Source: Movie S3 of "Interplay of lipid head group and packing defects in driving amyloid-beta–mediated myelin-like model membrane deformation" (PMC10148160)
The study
The authors add Aβ-40 peptide, pre-seeded with oligomers, to cell-free giant unilamellar vesicles (GUVs) of different lipid compositions and follow binding, aggregation and membrane changes over 24 h.

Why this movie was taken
It is one of a set of fluorescence recovery after photobleaching (FRAP) recordings on three membrane compositions at 12 h and 24 h. This one is a myelin-like GUV (DOPC/BSM/DOPE/PI/DOPS plus cholesterol) after 12 h with 2.5 µM Aβ-40. Green is Aβ-40 doped with 10% HiLyte Fluor 488-labelled peptide; the rhodamine-PE lipid label is not displayed here. Single panel, confocal, at the equatorial plane of the GUV. The white circle marks the bleached region (nominal radius 2.2 to 2.4 µm). Protocol: pre-bleach imaging at low laser power, bleaching at full power for 30 s, then imaging again at low power. No clock or scale bar is visible in the frames supplied; frame interval is not stated, and which protocol steps the file includes is unsure.

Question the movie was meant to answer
Is the peptide on this membrane mobile or immobile at 12 h, judged by the green signal in the circle after bleaching?

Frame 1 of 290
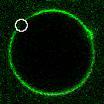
Aβ-40 coats this myelin-like vesicle as a nearly continuous shell, and the patch inside the circle has already lost its fluorescence, so the recording appears to start after the bleach. The vesicle is a cell-free lipid bilayer with no cytoskeleton or metabolism, so any movement of peptide must come from diffusion, binding and unbinding, or assembly. Labelled Aβ-40 traces the rim, a faint haze of it remains in the outside solution, and the lumen is dark, which suggests that the bilayer still keeps the peptide out at 12 h.

Bleaching destroys the dye but should leave the peptide in place. If Aβ-40 is bound as mobile monomers or small oligomers, unbleached peptide should slide in along the membrane from both edges of the gap, or swap in from solution. If it has joined into a cross-linked or fibrillar layer, the gap should persist.

The shell is uneven, with a brighter, slightly angular stretch on the side away from the bleach, possibly a local aggregate or stiffened membrane. The rim also dims gradually beside the circle. That could mean some peptide moved during the 30 s bleach, but stray bleaching light or thinner coating would look the same. One frame cannot yet separate mobile from immobile peptide.

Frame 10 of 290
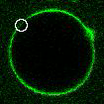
Aβ-40 may already be returning to the bleached patch. Within one image refresh, the labelled peptide inside the circle rises from roughly a sixth to a third of the signal on the distant, unbleached shell, although it still shows only as a faint, broken trace. This is a little beyond the image noise, so it is a likely first step rather than a firm one. The coat on the upper flank, which was dimmed well beyond the circle, also gains, while the lower flank does not. Early refilling of this kind would need a mobile fraction, arriving along the bilayer or from solution; with the frame interval unknown, its speed cannot be given.

Across the vesicle, the bright stretch has become a thicker clump that bulges on both sides of the rim line. This supports a discrete, peptide-rich body, perhaps an aggregate or a peptide-coated membrane fold. Its enlargement in a single step probably reflects the body sliding or tilting into the focal plane rather than new assembly, since peptide in solution is sparse. The body and the gap both keep their places on the rim, so the vesicle has not turned appreciably within the plane.

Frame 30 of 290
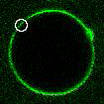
Aβ-40 is clearly reappearing on the bleached membrane. A broken line of labelled peptide now crosses the circle along the vesicle's contour, and its summed signal has reached about 60% of the distant shell, up from about 40% one image earlier. Its alignment shows membrane-bound peptide rather than solution haze, so a substantial mobile pool must already be refilling the patch. Inward diffusion should brighten the edges of the gap first, yet the trace appears across the patch, including its middle. Fast diffusion over so short a gap or exchange with peptide in solution could both do this, and the images are too noisy to choose. The image refreshes only every ten frames, so this last gain rests on one new image.

The peptide-rich body across the vesicle broadened once more, then became narrower and more closely aligned with the rim. This reversal supports the earlier reading that it shifts or tilts through the focal plane, and weakens the case for steady aggregate growth. The lumen remains dark, so the bilayer still appears to exclude Aβ-40.

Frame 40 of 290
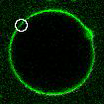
Aβ-40 in the bleached patch holds what it regained: the trace inside the circle is smoother and more continuous along the bilayer but no brighter overall than at frame 30, at a little over half of the distant shell. The clearer advance is just outside the circle on the upper flank, where the dimmed stretch of coat has been refilling since the first image. That is what peptide moving along the membrane out of the intact shell would produce, although binding from solution could add to it. The lower flank also looks brighter here, but it has gone up and down between images around its starting level and was hardly bleached, so it is weak evidence for filling from that side.

Across the vesicle, the peptide-rich body now lies mainly on the lumen side of a sharply kinked rim. An inward membrane fold would look like this, but so would an aggregate on the outer surface just above or below the equator, where the curved membrane projects inward. The rest of the lumen stays dark, giving no sign of leakage.

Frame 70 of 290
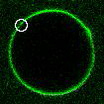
Aβ-40 on the bleached membrane keeps recovering: the patch has risen step by step to nearly three-quarters of the distant shell's signal. The upper flank now carries bright peptide right up to the circle and has nearly regained a full coat, and the line inside is stronger on that side, which fits a mobile fraction spreading along the bilayer. The lower flank stays thinner than the rest of the coat, much as it was in the first image, so it probably carries less peptide to begin with rather than failing to recover. With this much of the signal already back, the larger part of the peptide here must be able to move or exchange.

The peptide-rich body stayed broad until about frame 55, tapered by frame 60, and by frame 70 is only a modest thickening on a less sharply kinked rim. Such a quick loss, with no visible fragments, probably means it moved out of the focal plane rather than dissolved, making a fixed inward fold at the equator less likely. If the whole vesicle rolled, less-bleached membrane could also have entered the circle and added to the recovery, but the rim keeps its size and place.

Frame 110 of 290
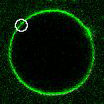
Aβ-40 has now refilled most of the bleached patch, so a large part of the coat is mobile at 12 h. The patchy trace inside the circle has become a continuous line joined to the shell at both ends. Over this interval it averages 85 to 90% of the distant shell, with swings between images as large as the remaining deficit. The half toward the upper flank, where the coat is richer, is stronger than the lower half. Lateral diffusion fits this best, although exchange with solution could contribute.

The untouched shell is itself about 15% brighter than at the start, while the outside haze and the vesicle's size have not changed. More peptide may be binding from solution, although a small focus change could contribute. The rise is far smaller than the recovery in the circle, so net binding alone cannot account for it.

The peptide-rich body thickened again by about frame 83, stayed broad until about 100, then tapered at the same kink. Its return argues against dissolution and suggests rocking through the focal plane. The line in the circle shows no matching pattern of changes, which makes a rolling vesicle a less likely source of the recovery.

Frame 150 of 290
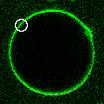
Aβ-40 recovery has slowed sharply: over this interval the patch stays at about 70 to 80% of the distant shell, and only the newest image is higher. That spread is close to the image noise, so most of the refilling was over by about frame 100. The main change is in its evenness. The lower half of the line in the circle lagged behind the upper half through frame 140 and now matches it, as expected when mobile peptide spreads along the bilayer and evens out. The thin lower flank looks brighter in this image, but it has varied this much before. The small remaining deficit could be peptide held in assemblies, very slow diffusion, or simply a coat that was thinner here before the bleach, since the patch lies between a thin stretch and a thick one.

The peptide-rich body broadens, tightens and broadens again, yet stays at the same kink, mostly on its lumen side. It is therefore probably anchored to the membrane and wobbling with it, with no net growth. An attached aggregate and a small fold both still fit. The lumen remains dark, giving no sign of leakage.

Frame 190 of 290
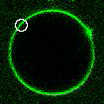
Aβ-40 in the bleached patch has stopped gaining on the rest of the coat. The line inside the circle is continuous in every image, about equally bright in its upper and lower halves, and holds at 80 to 85% of the distant shell. The mobile fraction has therefore largely equilibrated with its surroundings. The patch sits between a lower flank at about three-quarters of the average coat and an upper stretch at or slightly above it, so most of what looks like a deficit is probably uneven coating rather than trapped peptide. The circle spans only about a twentieth of the vesicle's circumference, so a mobile coat has ample unbleached peptide to supply it.

The untouched shell continues to brighten slowly and is now about a quarter above its first level, again without any change in the outside haze. This fits continued net binding of Aβ-40 to the membrane, with a focus change as the alternative.

The peptide-rich body lengthened along the rim, then became compact and bright again at the same kink. This fits continued wobbling of an attached aggregate or fold, without sustained growth. The lumen stays dark.

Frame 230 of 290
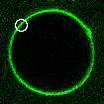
Aβ-40 in the bleached patch now belongs to an almost even coat. The line inside the circle is full and uniform from end to end and nearly matches the average of the membrane on either side. Averaged over these images it is little above the previous interval, at close to 90% of the distant shell, so the latest image's slight excess is probably noise on a plateau. Peptide spreading along the bilayer would leave this even line, with exchange from solution still possible. Only a small fixed fraction could remain, and the missing frame interval prevents a diffusion estimate.

The peptide-rich body shrank from a compact clump to a slim thickening by frame 223, then filled out slightly at the same kink. It has thinned and returned before, so wobbling through focus remains likelier than dissolution. The lumen stays dark.

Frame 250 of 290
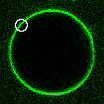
The mobile Aβ-40 adds nothing further to the bleached membrane over this interval. The line inside the circle stays continuous and even, and the slight dip in the newest image is within the noise. The patch has kept the same level relative to the shell since about frame 150, so this is a plateau rather than a slow climb. The coat is mostly mobile, and any immobile fraction is small.

The peptide-rich body keeps its kink through frame 243, with a faint lumen-side haze, then both are gone by frame 250, leaving a smooth, evenly curved rim. Because they vanish together, the kink is probably a local distortion caused by the body, rather than a lasting stiffness of that stretch. The body most likely left the focal plane; detachment is possible, although no free fragment is visible. The vesicle's unchanged outline does not exclude a small roll or focus shift, but the bleached patch shows no matching jump in signal.

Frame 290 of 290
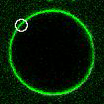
Aβ-40 in the bleached patch ends on a plateau. The line inside the circle stays continuous and even, at close to 90% of the distant shell and about 95% of the average of the stretches on its two sides. The lower flank is still thinner than most of the shell, but it was so in the first image and was hardly bleached, so it reflects an uneven coat rather than failed recovery. Across the movie, a nearly empty gap became a joined line, so at 12 h most of the peptide on this membrane is mobile, probably as monomers or small oligomers spreading along the fluid bilayer, with some exchange from solution possible. If the neighbouring coat is a fair stand-in for the missing pre-bleach image, an immobile fraction would be roughly 5 to 15% at most.

The untouched shell ends about a third brighter than it began while the outside haze is nearly unchanged, so the coat was probably still gaining peptide; a focus change is possible but the rim's size and thickness did not alter.

The peptide-rich body's stretch briefly regained a slight corner and lumen-side haze near frame 263, then smoothed again. This favours a body drifting out of focus over detachment at frame 250. The rim stays round and the lumen dark, giving no sign of rupture or leakage.

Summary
Aβ-40 binds from solution to a cell-free, myelin-like bilayer and coats it as a nearly continuous shell around a dark lumen. With no cytoskeleton or metabolism, bleached peptide can be replaced only by diffusion along the membrane, exchange with solution, or movement of the vesicle itself. At frame 1 the patch in the circle holds about a sixth of the distant shell's signal, and the coat on its upper flank is dimmed too. The patch reaches about 60% by frames 30 to 50 and 85 to 90% by frames 90 to 110; from about frame 150 to the end it stays near 88%. This course fits a largely mobile peptide pool, probably monomers or small oligomers, spreading along a fluid bilayer, with some exchange possible. Meanwhile the untouched shell brightens by about a third with almost no change in the outside haze. Across the vesicle, a peptide-rich body at a kinked rim thickened and thinned repeatedly, was gone by frame 250, returned weakly near frame 263, and was absent at the end, leaving a smooth rim. The vesicle neither ruptured nor visibly leaked.

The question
The movie answers yes for most of the peptide: at 12 h, the Aβ-40 on this membrane is largely mobile. Recovery measured against the distant shell is rapid at first, with a time constant of about 45 frames, and then levels off. The plateau is about 88% of the average shell but about 95% of the stretches on either side of the patch, because the coat is uneven and its lower flank was thin from the start. Any immobile fraction is therefore small, roughly 5 to 15% if the neighbouring coat stands in for the missing pre-bleach image. The frame interval is unknown and the file holds only 30 distinct images, so no diffusion rate can be given. Lateral diffusion cannot be fully separated from solution exchange, although the shell's net gain by frame 40, under 10%, is far too small to have filled the patch by new binding alone.

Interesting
First, the peptide-rich body and the kink came and went together (frames 40, 110, 230, 290), so an attached aggregate or a coated fold may distort the bilayer locally. I am fairly confident they are linked, but unsure which causes the other. Z-stacks with the rhodamine-PE signal would distinguish fold from aggregate, and bleaching the body would test whether its peptide exchanges.

Second, the whole untouched shell brightened steadily while the vesicle's size, rim thickness and outside haze stayed nearly the same. Net binding of Aβ-40 still under way at 12 h would explain it, but focus has not been excluded. The two other 12 h recordings in the set also brighten by about a quarter, whereas the 24 h myelin-like one does not. That fits a coat still filling at 12 h, though with one vesicle each my confidence is low. Imaging unbleached vesicles for the same time, with the lipid signal as a focus reference, would test it.

Third, the lumen stayed dark despite a dense coat, suggesting that bound peptide had not opened a large path for Aβ-40. I am fairly confident for labelled peptide, but small pores would be missed. Adding small dyes or ions outside would test them.

